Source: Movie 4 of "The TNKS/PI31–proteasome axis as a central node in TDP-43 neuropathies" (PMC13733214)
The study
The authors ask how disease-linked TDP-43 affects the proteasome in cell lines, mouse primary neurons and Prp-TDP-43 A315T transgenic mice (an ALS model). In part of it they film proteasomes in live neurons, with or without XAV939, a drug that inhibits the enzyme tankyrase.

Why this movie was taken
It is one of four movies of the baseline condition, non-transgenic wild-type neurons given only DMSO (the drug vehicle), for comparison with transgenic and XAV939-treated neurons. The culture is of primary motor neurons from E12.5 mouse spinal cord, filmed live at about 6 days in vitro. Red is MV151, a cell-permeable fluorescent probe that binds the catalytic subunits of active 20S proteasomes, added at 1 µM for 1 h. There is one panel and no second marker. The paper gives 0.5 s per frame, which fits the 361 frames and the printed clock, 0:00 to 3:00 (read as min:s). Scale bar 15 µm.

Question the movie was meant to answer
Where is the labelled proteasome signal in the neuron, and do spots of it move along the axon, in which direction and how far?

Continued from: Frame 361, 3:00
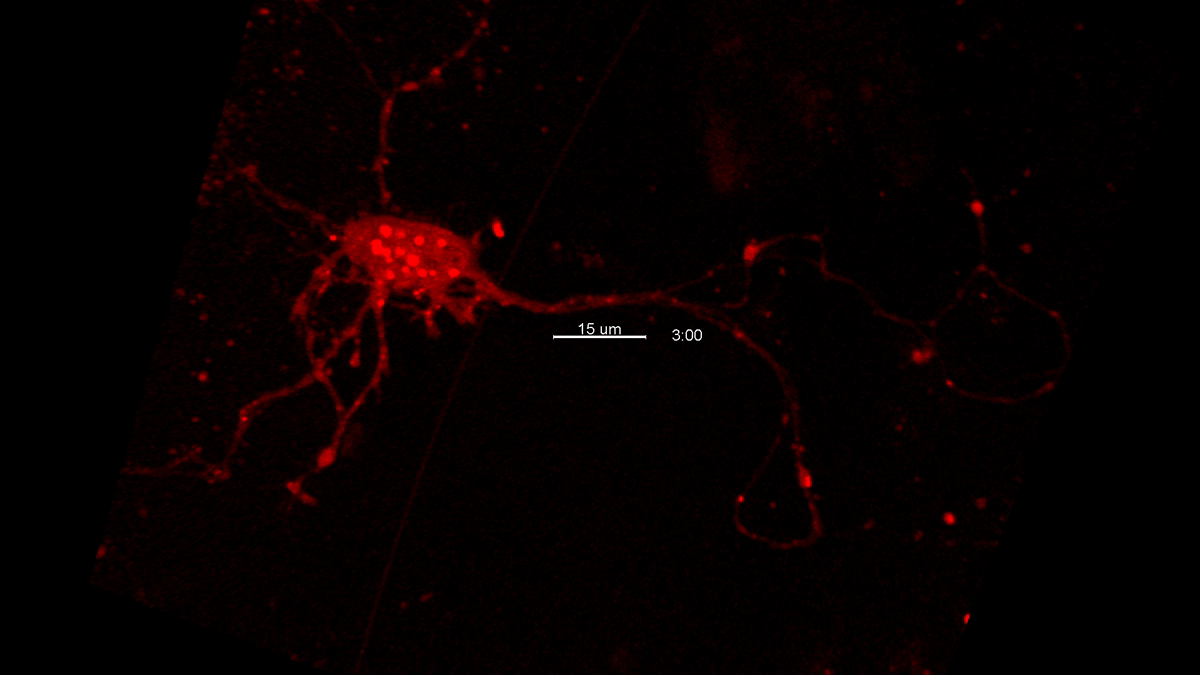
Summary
The 20S proteasome core degrades proteins, so a neuron must supply cores to its distant branches. MV151 marks cores that were active when labelled, and also inhibits them. In this wild-type, vehicle-treated motor neuron, label is densest in the soma and continues through all neurites (0:00). Most of it, including the large swellings, holds position throughout. A few puncta run and pause at about 0.3–1.4 µm/s, which fits microtubule motors. One travels out along the presumed axon's upper branch (0:00–0:35), round the far loop (to 2:04), then back toward the soma (2:08–2:31). Another passes it going toward the soma (0:13–0:50). In the lower branch a cargo advances stepwise into a terminal loop (to 2:24) and nearly stalls, and a shaft cargo runs outward to the branch point (1:59–2:23). In a curved neurite, probably a dendrite, one moves toward the soma, pauses at 0:58 and moves again from 1:24. Meanwhile rounded bodies become distinct in the soma as surrounding signal fades, and edges near the axon base protrude and retract, probably through actin turnover.

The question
Largely answered for this cell. The soma is brightest, and all neurites carry diffuse label, puncta and swellings (0:00, 3:00). Spots move both ways along the presumed axon. Outward runs include about 35 µm in the lower branch (0:00–2:24, if one cargo), about 20 µm in the shaft (1:59–2:23) and about 50 µm along the upper branch and into its loop (compare 0:00 with 0:43: nearly 40 µm already). The clearest soma-ward run covers about 30 µm (0:13–0:50, near 1 µm/s); the looping cargo returns 20 µm or more (2:08–2:31). A spot near the axon's branch point reverses (0:57–1:15). Because the fibres loop and run side by side, direction relative to the soma may differ from direction along the fibre. The movie cannot give population rates, identify motors, distinguish free from vesicle-associated proteasomes, or test tankyrase's role.

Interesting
First, a cargo goes round the far loop and heads back toward the soma. The path is well followed, though it merges with a small spot at 1:52 and two spots separate by 2:08, so identity is less certain afterwards. The axon might curl back on itself, keeping transport outward along the fibre, or the cargo might cross to another neurite and change motor. EB3 comets for microtubule polarity and labelling of single neurites would decide.

Second, cargoes often stop at swellings, forks and strand junctions (1:20, 1:21, 2:23, 2:31), then restart. Such sites might be track ends, crossings or tethers, but mid-branch pauses also occur. The larger moving spots are elongated and could be probe-filled organelles such as lysosomes; a lysosomal marker, tagged proteasome subunits and competition with an unlabelled inhibitor would test this.

Third, rounded bodies emerge in the soma while its diffuse label falls by about a third. Neurites lose about a quarter to two fifths as well, so bleaching probably unmasks existing bodies; two other wild-type vehicle neurons show them from the first frame. Whether they are condensates or lysosomes remains open.

